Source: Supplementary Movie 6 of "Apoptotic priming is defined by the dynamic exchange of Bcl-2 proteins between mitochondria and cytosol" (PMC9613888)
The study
The authors use photobleaching and photoactivation in living cells to measure how anti-apoptotic Bcl-2 proteins move between mitochondria and cytosol, and test whether BH3-only proteins, which regulate apoptosis, affect this movement.

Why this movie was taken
It belongs to a set in which each movie pairs Bcl-XL with a different BH3-only protein; here it is Puma. The cells are mouse embryonic fibroblasts lacking Bax and Bak, transiently expressing photoactivatable GFP-Bcl-XL (green once activated), mCherry-Puma (red, expected at mitochondria) and the nuclear marker H2B-mRFP (also red, so both share one colour). Green over red looks yellow. A region of the cell is activated with a 10 ms pulse of 405 nm laser light; the first frame appears to precede the pulse. Single merged view, spinning-disc confocal, 63x objective, 30 frames. The methods give one image every 5 s; no clock or scale bar is printed.

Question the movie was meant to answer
When Puma is co-expressed, what happens over time to the Bcl-XL signal activated in one region of the cell, inside that region and elsewhere?

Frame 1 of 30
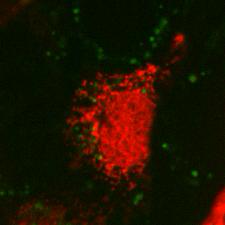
In this fibroblast, Bcl-XL is still essentially dark, so the system is at its pre-activation baseline. Bcl-XL inserts into the outer mitochondrial membrane by a C-terminal tail. In other work about half of it was stably membrane-bound, while the rest exchanged with the cytosol with a half-time near 20 s (PMC3594749). Puma, a BH3-only protein, grips Bcl-XL twice, through its BH3 domain and through its C-terminus, which also binds membranes (PMC10185343). Without Bax and Bak, Puma should not permeabilise mitochondria, so the partnership can be watched without the cell dying.

H2B fills the large nucleus, while mCherry-Puma marks short, grainy bodies crowded around it, densest along one flank and one end, with a few reaching into a narrow extension. This pattern fits perinuclear, probably fragmented mitochondria. No separate mitochondrial marker confirms it, and in other cells exogenous Puma sits largely on the endoplasmic reticulum (PMC10185343). The sparse specks in the GFP channel mostly miss the Puma bodies, and many lie well beyond them, so they are probably autofluorescent vesicles or background rather than activated Bcl-XL.

The pulse will tag Bcl-XL in one region only. If Bcl-XL exchanges through the cytosol, that region should dim while distant mitochondria brighten; if Puma holds it on the membrane, the signal should stay put. Dimming alone could be bleaching, and spread along connected mitochondria could mimic exchange locally.

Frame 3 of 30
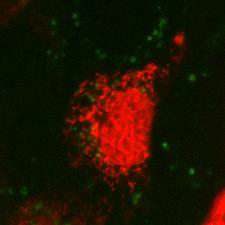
The cell is still at baseline: over these roughly 10 s, no region gains a patch of activated Bcl-XL, so the pulse has probably not yet been delivered. The Puma-bearing bodies shift and rearrange slightly beside the nucleus, as mitochondria do when they jostle on the cytoskeleton, but they keep their overall perinuclear arrangement. Puma stays particulate, with no obvious rise in the surrounding cytoplasm, consistent with stable membrane anchoring. Bulk retention alone cannot show whether individual Puma molecules exchange.

The GFP-channel specks also wander and flicker over this interval without following the Puma bodies. Several curve around a dark zone that may be the nucleus of an untransfected neighbour, which strengthens the reading that they are autofluorescent vesicles, perhaps lysosomes. The mitochondrial movement matters later: within an activated region, signal could be lost or gained simply because organelles cross its edge, without Bcl-XL leaving the membrane.

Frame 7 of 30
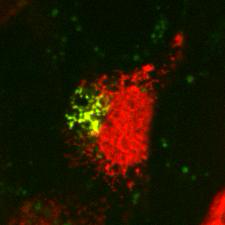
The pulse has now landed, between frames 5 and 6, and has tagged the Bcl-XL on one flank of the perinuclear mitochondria. Activated Bcl-XL lights up the same short, clumped bodies that already carried Puma, so the two proteins share these organelles. The overlap fits Puma-Bcl-XL complexes on the outer membrane, but does not prove binding at this resolution.

Over the roughly 5 s that follow, the tagged mitochondria keep their signal and only shift slightly. Puma-bearing mitochondria at the nuclear poles and in the extension gain no clear Bcl-XL signal, and no haze fills the cytoplasm between. That absence is informative even this early. In the paper's companion movie of Bcl-XL without a BH3-only partner, mitochondria around the activated region already glow in the first image after the pulse and brighten further 5 s later, as expected if mobile Bcl-XL quickly diffuses and re-inserts elsewhere, with some stray activation possible. Here little mobile Bcl-XL seems to have been available, so nearly all that was tagged is membrane-bound. The patch's fairly sharp edge also argues against rapid spread through a connected network, as expected if these mitochondria are fragmented. A slower exchange would need more than one interval to show.

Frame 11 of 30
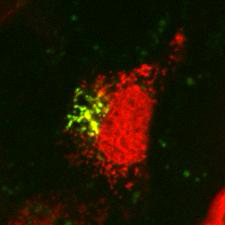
Bcl-XL is staying on the mitochondria where it was tagged. About 25-30 s after the pulse, the activated patch still occupies the same flank of the nucleus, its brightest clumps remain recognisable and rich in Puma, and its total signal is essentially what it was in the first image after activation. The unrelated vesicles in the GFP channel fade meanwhile, so even the slight variation within the patch need not mean that Bcl-XL has left.

Puma-bearing mitochondria at the nuclear poles and in the extension still gain no clear Bcl-XL signal, which argues against rapid exchange through the cytosol. The mitochondria themselves keep jostling: the patch's texture rearranges, and a mixed-signal body near the nucleus at its edge becomes more distinct, probably through organelle movement or overlap.

This fits Puma holding Bcl-XL on the membrane, and the timescale is now long enough to matter. In other work the mobile half of Bcl-XL exchanges with a half-time near 20 s (PMC3594749), and in the companion cell expressing Bcl-XL alone the activated patch has lost over a fifth of its signal by this point while mitochondria elsewhere brighten. A slower component of exchange remains possible.

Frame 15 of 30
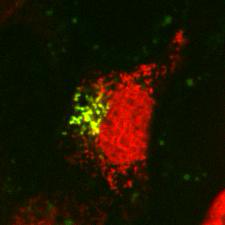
Bcl-XL remains confined to the mitochondria where it was tagged, now about 45-50 s after the pulse. The brightest Puma-rich clumps beside the nucleus persist with little dimming, and Puma-bearing mitochondria at the nuclear poles and in the extension still show no clear gain. Little net transfer through the cytosol is therefore visible, whereas the companion patch without a BH3-only partner has by now lost more than a third of its signal. Small amounts diluted across many mitochondria could still go undetected.

What does change is organelle position. The outermost tagged bodies draw slightly inward and bunch together, while one small body carrying both Bcl-XL and Puma breaks away from the patch's rim and moves outward between frames 13 and 15. It is probably a tagged mitochondrion in transit, and it shows how Bcl-XL can leave the region without leaving its membrane. The mixed-signal body at the patch's edge near the nucleus becomes a short strand carrying both proteins, probably a tagged mitochondrion sliding alongside or over a Puma-only neighbour; fusion that shares outer-membrane Bcl-XL is possible but not resolved. Untagged mitochondria rearrange too, spreading along the extension and lining up at the opposite pole.

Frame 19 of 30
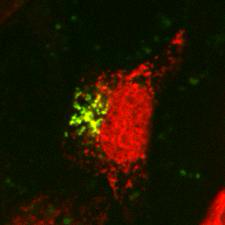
Bcl-XL is still held on the tagged mitochondria about 65-70 s after the pulse. The main Puma-rich clumps beside the nucleus can be followed throughout and lose little brightness, while Puma-bearing mitochondria at both nuclear poles and in the extension gain no clear Bcl-XL. Another 20 s without visible transfer further limits how fast exchange can be. In the companion cell without a BH3-only partner, the patch has fallen to about half over the same time, so retention here probably depends on Puma, although that compares one cell with one cell.

The mitochondria remain mobile. The strand carrying both proteins stays near the nucleus, but a gap opens between it and the mostly Puma-only body beyond it. That favours sliding or overlap over lasting fusion, which would have let outer-membrane Bcl-XL spread into the neighbour; a brief or partial contact is not excluded. The small body that left the patch lingers just outside it and keeps both its Bcl-XL and its Puma. Untagged mitochondria near the base of the extension draw into an elongated row, and those at the opposite pole bunch into an arc, then reform a tapering file, probably through cytoskeletal transport.

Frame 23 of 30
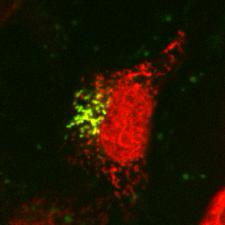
Bcl-XL remains with the tagged mitochondria about 85-90 s after the pulse, and the signal's main movement is that of the organelles carrying it. At the patch's outer edge, a tagged mitochondrion, or a short chain of them, reaches away from the nucleus. Its tip first looks separate, then joins a thin process that stays bright in Bcl-XL. This reverses the earlier inward bunching and probably reflects cytoskeletal pulling; it extends the patch without Bcl-XL leaving the membrane.

The mixed-signal strand beside the nucleus breaks into smaller bodies, some now relatively richer in Puma. Reshuffled overlap, slight focus change or modest Bcl-XL loss could each explain that. A small Puma-bearing body, poor in Bcl-XL, now sits at the edge of the dark space that the tagged mitochondria surround, and it does not visibly fill with Bcl-XL although tagged neighbours lie against it. If it is an untagged mitochondrion, even short-range transfer is slow.

Puma-bearing mitochondria elsewhere still gain no clear Bcl-XL, although they are active: those near the extension's tip resolve into an elongated strand, and those at the opposite pole spread into a loose meshwork. Such strands suggest that the mitochondria are not all fragmented, though no connection from them into the tagged patch can be seen.

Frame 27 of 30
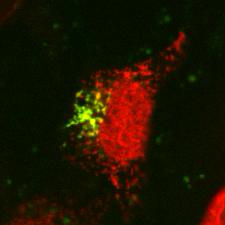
Bcl-XL still stays with the mitochondria where it was tagged, now about 105-110 s after the pulse. The Puma-rich core beside the nucleus and the process reaching away from it both persist, while Puma-bearing mitochondria at the poles and in the extension gain no clear Bcl-XL. Bodies between the core and the nucleus look dimmer in Bcl-XL while their Puma changes little, although H2B light from the adjoining nucleus contributes to that reading. Slow Bcl-XL loss, organelle mixing or bleaching could each explain it. The core keeps its signal, so uniform bleaching alone does not fit unless bunching offsets it there.

The untagged mitochondria keep remodelling. The strand near the extension's tip first lengthens, then shifts outward and compacts into the tip, probably by cytoskeletal transport. The row at the extension's base holds together before breaking into shorter pieces, by fission, separation of touching organelles or loss of focus. The small body that left the patch earlier drifts farther from it. It carries Puma as well as Bcl-XL, in about the proportion seen on tagged mitochondria, so it is more probably a transported mitochondrion than an autofluorescent vesicle.

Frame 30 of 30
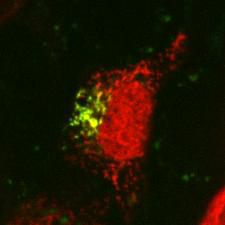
Bcl-XL ends the movie still concentrated on the mitochondria tagged about 120-125 s earlier. The region keeps roughly 85-90% of its first post-pulse signal, so little net transfer occurs within two minutes. The Puma-rich core persists; its clump nearer the nucleus becomes rounder and more compact, and Puma concentrates there together with Bcl-XL, as expected if tagged mitochondria bunch or overlap rather than new Bcl-XL arriving. The process reaching away from the nucleus shortens and resolves into small bodies, consistent with retraction, separation or a focus change.

Untagged mitochondria at the extension's base progressively draw into a branched, arched strand, yet gain no clear Bcl-XL. A faint mixed-signal body at the opposite pole is no exception: its GFP-channel signal was there before the pulse and has only faded, while a Puma-bearing mitochondrion has moved over it, so it is probably an autofluorescent vesicle.

Overall, Bcl-XL is stably retained on Puma-bearing membranes, with modest loss or bleaching still possible. In the companion cell with Bcl-XL alone, the patch falls to about 40% over the same time and mitochondria across the cell light up, which points to Puma as the cause. Whether it acts through BH3 binding, its C-terminal grip or both needs binding mutants.

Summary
Bcl-XL inserts into the outer mitochondrial membrane and, in other work, about half of it exchanges with the cytosol with a half-time near 20 s (PMC3594749). Puma binds it through its BH3 domain and its membrane-binding C-terminus (PMC10185343), so it could hold Bcl-XL in place; lack of Bax and Bak should prevent Puma from permeabilising mitochondria. For the first 20 s, Puma marks what are probably perinuclear mitochondria while Bcl-XL is essentially dark. The pulse, between frames 5 and 6 (20-25 s), tags Bcl-XL on Puma-bearing bodies along one nuclear flank. Until the movie ends at 145 s, Bcl-XL stays concentrated there, keeping roughly 85-90% of its first signal. Puma-bearing mitochondria at the nuclear poles and in the extension gain no clear signal. Meanwhile the organelles move: tagged mitochondria bunch inward by 70 s as one small tagged body breaks away, reach outward by 110 s, and compact beside the nucleus by 145 s. Untagged ones form strands and rows. The signal's movement therefore mostly follows mitochondria rather than Bcl-XL changing membranes.

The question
With Puma co-expressed, activated Bcl-XL largely remains in the activated region for about two minutes and does not visibly appear on other mitochondria or as a cytosolic haze. Frame 7 shows the patch soon after activation; frames 15, 23 and 30 show it persisting while distant Puma-bearing mitochondria stay untagged. The companion movies give the comparison this one lacks. With Bcl-XL alone, the patch falls to about 40% in the same time and mitochondria across the cell brighten, even though many there are short too, so fragmentation alone does not explain confinement. Noxa, known mainly as an Mcl-1 partner, leaves Bcl-XL spreading much as it does alone, so expressing any BH3-only protein is not enough; with Bim or Bad, Bcl-XL stays put as it does with Puma. Together these support Puma-driven retention, from one cell per condition and without bleaching correction. Slow exchange, or small amounts diluted across many mitochondria, could go undetected.

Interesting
First, the Bcl-XL-to-Puma ratio varies between tagged mitochondria: outer bodies look relatively Puma-poor, those beside the nucleus Puma-richer (frames 7 and 15), although H2B light from the nucleus exaggerates this. If Puma sets retention, Puma-poor mitochondria should lose Bcl-XL faster. The movie does not clearly show that: by the end both the outer and the nuclear-side parts of the patch have dimmed while the middle has not, and at the outer edge Puma falls too, as organelles move away. Tracking bleach-corrected loss per organelle against Puma level, with a nuclear marker in another colour, would test it.

Second, tagged mitochondria curve around a dark space throughout frames 7-30, and the same space is already there before the pulse. From about frame 20 to frame 28 a small Puma-bearing body, poor in Bcl-XL, sits at its edge among tagged neighbours, without a clear lasting gain in Bcl-XL. If it is an untagged mitochondrion, Bcl-XL is not passing readily even between close neighbours, but it is near the resolution limit. The space could be a vacuole, large endosome or lipid droplet; its identity is a guess. Lysosomal and lipid dyes, or correlative electron microscopy, could identify it.

Third, the Puma-bearing bodies are assumed to be mitochondria, yet exogenous Puma went mainly to the endoplasmic reticulum in other cells (PMC10185343). Untagged ones near the extension form elongated and branched strands (frames 23 and 30), which could be transport, alignment or fusion; I am unsure which. A mitochondrial matrix marker and an endoplasmic reticulum marker would settle identity, matrix-targeted photoactivatable GFP would test fusion, and brief nocodazole treatment would test microtubule-based transport.

